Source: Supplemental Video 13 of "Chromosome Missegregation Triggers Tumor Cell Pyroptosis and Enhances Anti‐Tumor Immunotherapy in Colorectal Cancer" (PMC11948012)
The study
The authors change the levels of the transcription factor YY2 and of BUB1B, a mitotic checkpoint gene, in colorectal cancer cells, and examine mitosis, cell fate and the immune response to tumours.

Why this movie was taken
It belongs to a set of three of human HCT116 cells: control (pcCon), YY2-overexpressing, and YY2-overexpressing with BUB1B knocked down by shRNA. According to its caption this file is the third condition; the frames carry no treatment label, so this rests on the caption alone. DNA was stained live with Hoechst 33342 for 30 min before imaging; the green signal is presumably this stain in false colour. Single panel, inverted widefield fluorescence microscope, one image every 5 min. The printed clock appears to be hours:minutes, 00:00 to 01:25 (18 frames). Time zero is not defined. No scale bar is seen in the frames supplied.

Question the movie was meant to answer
How does a cell with this combination of changes go through mitosis, and how long does it take, compared with the other two conditions?

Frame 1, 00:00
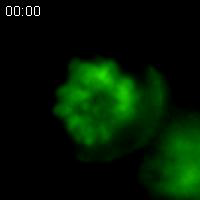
This human colorectal cancer cell is dividing, with Hoechst reporting only its DNA. In a normal mitosis, chromosomes condense, the nuclear envelope breaks down, and spindle microtubules capture the kinetochores and bring the chromosomes to the equator. Unattached kinetochores generate a checkpoint complex containing BUBR1, the BUB1B product, which restrains APC/C-CDC20. Once all are attached, that brake lifts, securin and cyclin B are destroyed, and the sister chromatids part. BUBR1 also helps stabilise attachments by recruiting the phosphatase PP2A-B56. The experiment asks whether lowering BUB1B in YY2-overexpressing cells changes the length or accuracy of this sequence.

The cell has already entered mitosis and is probably in prometaphase: its condensed chromosomes form a lobed ring, with blunt projections outward and a DNA-poor centre. In other human cells, such a rosette forms as chromosomes gather around the nascent spindle with their arms pointing out, so we may be looking roughly along the spindle axis. Late prophase, with chromatin pressed against the envelope, is less likely given the scalloped outline, but neither envelope nor spindle is labelled. The faint crescent beside the ring may be dye in the cytoplasm or an out-of-focus neighbour. Because mitosis began before the clock started, its full duration cannot be read from this movie.

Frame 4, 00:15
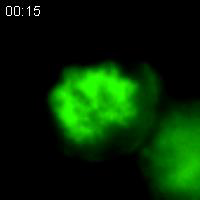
The chromosomes are still being rearranged without yet parting, so the cell is probably still in prometaphase. Over these 15 minutes the open rosette gives way to a more filled-in, uneven mass: chromatin extends into the formerly DNA-poor centre, while dense clusters build up along two sides of the ring with narrow gaps between them. Microtubule capture and kinetochore motors pulling chromosomes inward would produce this, though a tilting spindle could also superimpose parts of the ring. Neither a compact plate nor two separating sets is visible.

The chromosomes' stronger Hoechst signal may reflect closer packing, but continued dye uptake or a focus change could contribute, so it does not measure condensation. The faint crescent keeps following the cell's rounded margin, which favours cytoplasm over a neighbour.

Sister chromatids evidently remain together, consistent with APC/C still being restrained. That does not show how strong the checkpoint is: even with BUB1B reduced, residual BUBR1 could suffice, and cyclin B destruction takes time.

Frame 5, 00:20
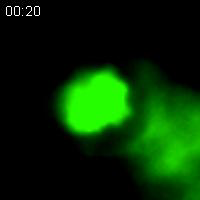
The chromosomes have gathered into a much tighter group, probably as the spindle brings them toward its equator. Within five minutes the lobed mass, with its gaps, becomes a smaller, blunt-edged body with only shallow scallops. Kinetochore motors and microtubule growth and shrinkage, together with forces pushing on the chromosome arms, would draw outlying chromosomes inward this way. The signal is now saturated, which hides any remaining gaps but would tend to enlarge the outline, so the shrinkage is probably real. Part of it could still come from the spindle tilting.

The broad shape suits late prometaphase or a metaphase plate seen obliquely or face-on. No sister sets are visibly apart, although an early anaphase viewed along the spindle axis could superimpose them, so full alignment and checkpoint release cannot be timed here.

The neighbour's diffuse signal now reaches closer and blends with the faint crescent. Similar crescents outline other mitotic cells in this study even on sides with no neighbour, so the crescent is probably still the dividing cell's own dye-containing margin.

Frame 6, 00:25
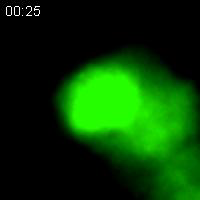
The cell still holds its chromosomes in one group, with no sister sets visibly apart, so it is probably still between late prometaphase and metaphase. The group has lost most of its scallops and looks rounder and slightly broader, keeping a shallow indentation on one side. Chromosome arms settling around the equator could smooth the edge, but the stronger saturation and wider halo suggest blur or glare, so I would not read this as decondensation or the start of separation. An early anaphase seen end-on also remains possible.

The larger change is next door: the neighbour's diffuse, mottled signal, probably an out-of-focus interphase nucleus, now abuts or overlaps the chromosomes. Cell crowding or movement, or drift of the mitotic cell, could bring them together. The overlap hides the faint crescent, so the dividing cell's margin can no longer be traced on that side.

The cell has spent at least 25 minutes in mitosis, which by itself does not show whether BUB1B loss has weakened the checkpoint.

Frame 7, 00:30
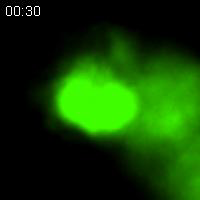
The chromosomes have reorganised into a longer, narrower group that is still continuous, so I see no clear anaphase. In five minutes the nearly round mass has become a thick oval, probably because the spindle is rotating or tilting and showing a metaphase plate less face-on. The shallow indentation has moved to the opposite edge, which also fits turning or rearrangement. Continued congression could narrow the group too. The two blunt lobes beside the notch might instead be sister sets starting to part, but saturation hides any gap between them.

A hazy fringe borders the notched side, with a fainter streak beyond it. These could be chromatin outside the focal plane, including unaligned chromosomes, or material from another cell, so I would not call them missegregation. The neighbour's brightest region now lies farther from the chromosomes, indicating relative movement or refocusing rather than any lasting contact.

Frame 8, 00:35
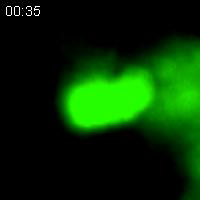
The spindle has probably brought most chromosomes into a metaphase plate that now lies nearer edge-on. The thick oval has become a narrower, slightly longer bar with a different tilt, as expected if the spindle is still rotating, through dynein pulling on astral microtubules at the cortex. Further congression could also thin the plate, and sharper focus may contribute. On this reading the unlabelled spindle poles lie on either side of the bar.

The bar stays continuous along its length, which weakens the suggestion that its two lobes were parting sister sets, although saturation could hide a narrow gap. Sister cohesion therefore probably still holds at 35 minutes.

One end bears a dimmer projection beside the notch. It may be chromosome arms, a bent plate or an incompletely aligned chromosome, so it is not yet evidence of an error. The outlying streak has gone and the fringe has faded, favouring out-of-focus material over stable stray chromosomes. A dimmer gap now separates the neighbour.

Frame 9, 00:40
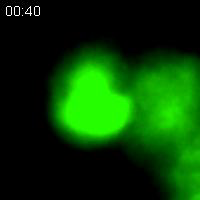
The chromosomes have left the bar-like arrangement without visibly splitting into two sets, so the cell is either still turning its metaphase plate or just starting anaphase. In five minutes the bar becomes a shorter, three-cornered mass, with a broad base and one blunt lobe rising from it beside a notch. A spindle tilting back toward the viewer would expose the plate's face and shorten its long axis. If APC/C has instead just triggered cohesin cleavage, an oblique anaphase could superimpose one sister set on the other, the lobe belonging to the farther set; saturation would hide the gap. A three-armed plate on a multipolar spindle is also possible, but poles are unlabelled and one frame cannot support it.

The edge-on plate inferred at 00:35 was therefore not a settled orientation, if it was a plate at all. The wider haze around the lobe suggests chromatin above or below focus, not necessarily lagging chromosomes. Anaphase onset still cannot be timed, nor BUB1B's effect judged.

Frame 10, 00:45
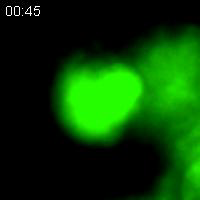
The cell still holds its chromosomes together, probably while the spindle keeps turning, so sister separation remains unproven. The chromosome group is again three-cornered and continuous. Its notch and the two lobes beside it have swung round together by roughly 60 to 70 degrees, while the group has moved little, as rotation of the spindle or of the whole rounded cell would produce. The lobe that stood out at 00:40 is now shorter, so some tilt or rearrangement is probably also involved.

This weakens my suggestion that anaphase was starting at 00:40: human sister sets usually move micrometres apart within five minutes, although an end-on view could still superimpose them. The persistent three-cornered form keeps a bent or three-armed plate possible, without establishing a multipolar spindle.

The neighbouring nuclei shifted together past the mitotic cell, suggesting crowd movement that could help roll it. At least 45 minutes without visible separation offers no sign of hurried mitotic exit, but residual BUBR1 or slow alignment could explain that.

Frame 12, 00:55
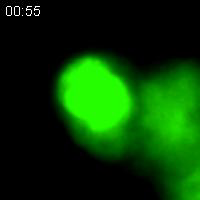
The cell still holds its chromosomes in one mass, probably as the spindle goes on turning and tilting, with no visible sister separation after at least 55 minutes in mitosis. The mass first lost its notch and became a smooth oval at 00:50. Five minutes later it was broader, with its long axis nearly perpendicular to the earlier one. Rotation alone would not broaden it, so a metaphase plate has probably tilted to show more of its face. Losing the three-cornered form weakens the idea of a stable three-armed plate.

Shallow steps now mark opposite sides of the mass. They could be chromosome arms at the rim, or two offset sister sets in early anaphase seen obliquely, with saturation hiding any gap between them.

A dim rounded cap lies beyond one end, on a different side from the haze at 00:50. It may be dye-containing cytoplasm or out-of-focus chromatin, so it is not evidence of missegregation. The neighbouring nuclei shifted markedly relative to this cell, so crowd movement may again be helping to roll it.

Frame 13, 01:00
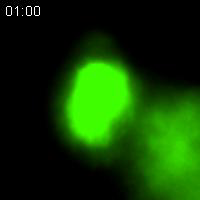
The cell still shows no clear sister separation after at least an hour in mitosis, and the spindle is probably still turning. The chromosome mass has swung round by roughly 55 degrees, is slightly longer and narrows toward one end, where a notch has reopened beside a blunt lobe. A bent metaphase plate seen obliquely could look like this. Two overlapping sister sets in early anaphase remain possible, because saturation would hide a gap, but the mass has lengthened too little to show them moving apart.

The dim cap has vanished from one end and a fainter one lies beyond the other. The chromosomes may have shifted within dye-containing cytoplasm as the cell rolled, but out-of-focus chromatin could also give this signal. The neighbouring nuclei again moved much farther than the mitotic cell, so the cells are not moving as one.

In other human cells, strong BUBR1 loss hastens mitotic exit. This cell shows no such haste, so useful checkpoint activity probably remains, though knockdown in this cell is unmeasured.

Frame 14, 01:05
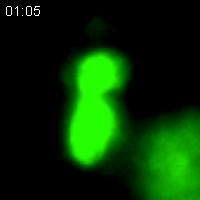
The cell has probably begun anaphase, pulling its sister chromatids toward opposite spindle poles, but a two-lobed metaphase plate seen edge-on remains a serious alternative. In five minutes the compact chromosome mass becomes roughly 40% longer, about a third longer than the bar seen at 00:35, and pinches into two lobes. That speed fits APC/C-CDC20 destroying securin and so freeing separase to cut cohesin, after which kinetochore microtubules shorten and the spindle elongates. On that reading onset falls between 01:00 and 01:05, or slightly earlier if the sets were superimposed.

The arrangement is unusual for anaphase. The larger lobe lies along the line joining the two, whereas the sister sets of a BUB1B-knockdown cell in the same study parted lying at right angles to that line. In a YY2-overexpressing cell of the study, a notched, two-lobed plate lasted about 40 minutes before its sister sets parted.

A thick neck of Hoechst signal still joins the lobes. Lagging chromosomes, a chromatin bridge or an undivided plate could produce it, and saturation could merge two nearby sets. The lobes look unequal, but tilt may explain that, so missegregation, and any link to BUB1B, remains unproven.

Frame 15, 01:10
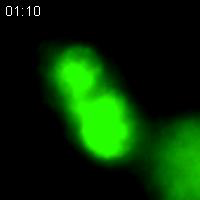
The cell probably continues anaphase, but its two chromosome groups are still joined and have not visibly moved farther apart. The neck between them has become thinner and dimmer and lies along one side, leaving a deeper cleft on the other. Continued pulling on sister chromatids could draw out trailing arms, lagging chromosomes or tangled DNA this way. This makes a chromatin bridge more plausible than at 01:05, although blur could still join two close groups.

The axis through the groups has swung by roughly 35 degrees, and the smaller group now has a dim, unfocused cap. The spindle or whole cell is therefore probably still rolling, which could shorten the apparent separation and make the groups look unequal. Real unequal segregation is possible, but Hoechst saturation prevents comparing DNA content.

Neither group forms a clear bar across the axis, as in a typical side-on anaphase, so a distorted, unseparated plate is not excluded. BUB1B's role remains unresolved.

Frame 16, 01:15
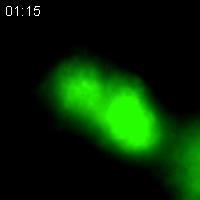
The cell now holds two chromosome groups at different depths, probably the sister sets of an anaphase on a tilted spindle. The smaller group has become dim, broad and mottled, while the larger stays saturated and compact. Daughter chromatin decondensing in telophase should soften both groups, so the smaller one has more likely moved out of focus. Its dimness therefore does not show that it received less DNA; a control cell in the same study shows a similar bright-and-dim pair as its sets part.

The axis through the groups has turned by nearly 30 degrees, so the cell or spindle is still rolling. Their projected spacing has not grown since 01:10, though tilt could hide further separation.

The sharp neck along one side has given way to diffuse signal, which weakens the case for a thick chromatin bridge, although a thin or unfocused one could remain. The larger group is now a separate oval, but its long axis lies within about 20 degrees of the line joining the groups, not across it as a sister set usually would. A distorted plate with one end out of focus is therefore not excluded. Cytokinesis cannot be judged from DNA alone, and missegregation remains unproven.

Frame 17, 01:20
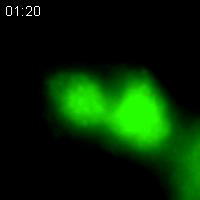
The cell probably is in anaphase or early telophase, with its two chromosome groups more clearly resolved as the spindle or cell keeps rolling. The axis through them has turned by roughly another 15 to 20 degrees, but their projected spacing is essentially unchanged. That is unusual: in a BUB1B-knockdown cell of the same study, sister sets nearly doubled their spacing in the first ten minutes after parting and only then stopped. Here the spacing has not grown at any point since 01:05, so the groups have stalled, are moving apart along the line of sight, or were never fully separated.

The larger group now has a smaller saturated core and softer margins. Chromatin beginning to decondense would do this, but so would a focus change, and the smaller group is little changed in size and brightness, so decondensation of both is not shown.

A deeper cleft separates the groups on one side. If the surrounding haze is cytoplasmic dye, a cleavage furrow may be ingressing there, but no membrane is labelled. Dim signal still spans the gap on the other side, so blur or a thin chromatin bridge remain possible. Neither unequal segregation nor a BUB1B effect is shown.

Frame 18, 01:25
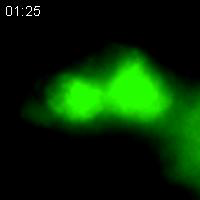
The cell's two chromosome groups remain close together and apparently condensed, so it is probably still in anaphase or early telophase. The smaller group has recovered a compact, saturated core, which supports defocus as the cause of its earlier dimness and weakens my 01:20 suggestion that chromatin was decondensing. The axis through the groups has turned by another 20 degrees or so, about 100 degrees in all since 01:05, with almost no change in projected spacing. Tilt alone would have to hide separation in every one of these views, so the groups have probably not moved far apart.

Clefts now flank a narrow junction on both sides. It is dimmer than the groups but brighter than at 01:20, so they are no more clearly disconnected than before. A chromatin bridge could hold trailing sister DNA there, but blur from two close groups could also fill the gap. With both groups bright, the size difference persists. Unequal segregation is one explanation, but tilt and saturation prevent a DNA comparison, and a control cell in the same study also ends as an unequal-looking, joined pair.

The recording ends about 20 to 25 minutes after probable anaphase onset, before reformed nuclei or completed cytokinesis can be recognised. It gives a minimum of roughly an hour before anaphase; BUB1B's contribution requires more cells per condition.

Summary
In mitosis, spindle microtubules capture and align chromosomes while unattached kinetochores, acting through BUBR1 and other checkpoint proteins, restrain APC/C-CDC20. Releasing that brake frees separase to cut cohesin, so sister chromatids can part.

This cell was already in mitosis at 00:00, its condensed chromosomes forming a lobed, prometaphase-like ring. They filled the centre by 00:15 and gathered into a compact group by 00:20. From 00:25 to 01:00 the group stayed continuous while its outline and orientation kept changing, probably a metaphase plate turning and tilting with the spindle or the whole cell.

By 01:05 it had lengthened and pinched into two lobes, so anaphase probably began between 01:00 and 01:05. A two-lobed plate seen edge-on is not excluded: the larger lobe lay along the line joining the two, unlike ordinary sister sets. The groups were most distinct at 01:20 and had clefts on both sides of their junction at 01:25, but their projected spacing never grew after 01:05. Recording ended before reformed nuclei or completed cytokinesis could be recognised.

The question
The movie answers partly. This cell gathered its chromosomes (00:00–00:20), held them together (00:25–01:00), then probably separated them into two groups (01:05–01:25). It spent at least about an hour in mitosis before probable anaphase; both entry and exit fall outside the recording.

In the matching movies, the control cell took about 40 to 50 minutes from loss of its round nucleus to visible separation, and the YY2-overexpressing cell about 80 to 95. This cell's minimum of about an hour lies above the control; it was probably faster than YY2 alone only if mitosis began shortly before recording. That is compatible with BUB1B knockdown partly reversing a YY2-linked delay, but with one cell each it cannot show it.

Nothing suggests hurried exit, as strong BUBR1 loss causes in other mammalian cells [PMC5155540], but knockdown here is unmeasured. Accuracy is unresolved: saturation, blur and tilt prevent a DNA comparison. The treatment rests on the caption.

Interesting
1. Delay after gathering. The chromosomes were compact by 00:20, yet no separation was visible for about 40 minutes. The control held its plate almost as long, so this may be ordinary under these conditions. Hidden unattached kinetochores, slow APC/C activation or light damage could contribute; strong blue light slows alignment and prolongs mitosis in human cells [PMC10620154]. Low-light imaging of H2B and cyclin B reporters, with MAD2 at kinetochores and an MPS1 inhibitor, would separate these.

2. Persistent turning. The chromosome axis kept reorienting, by about 100 degrees even after 01:05. The YY2-overexpressing cell's plate also turned widely, so this is not special to the knockdown. The spindle may be poorly anchored through astral microtubules and dynein, or the rounded cell may roll. I am confident of reorientation, not of its source. Three-dimensional imaging of tubulin, centrosomes and membrane would tell.

3. Close, unequal, joined groups. The groups stayed a fixed distance apart for 20 minutes, whereas sister sets in a BUB1B-knockdown cell nearly doubled their spacing in ten. A chromatin bridge, stalled anaphase, separation in depth or a distorted plate could explain this; my confidence in any one is low. The size difference alone is weak evidence, since a control cell also ended as an unequal-looking pair. Unsaturated z-stacks with labelled poles, centromere counts in the daughters, and staining for PICH and BLM, which coat ultrafine bridges, would test it.

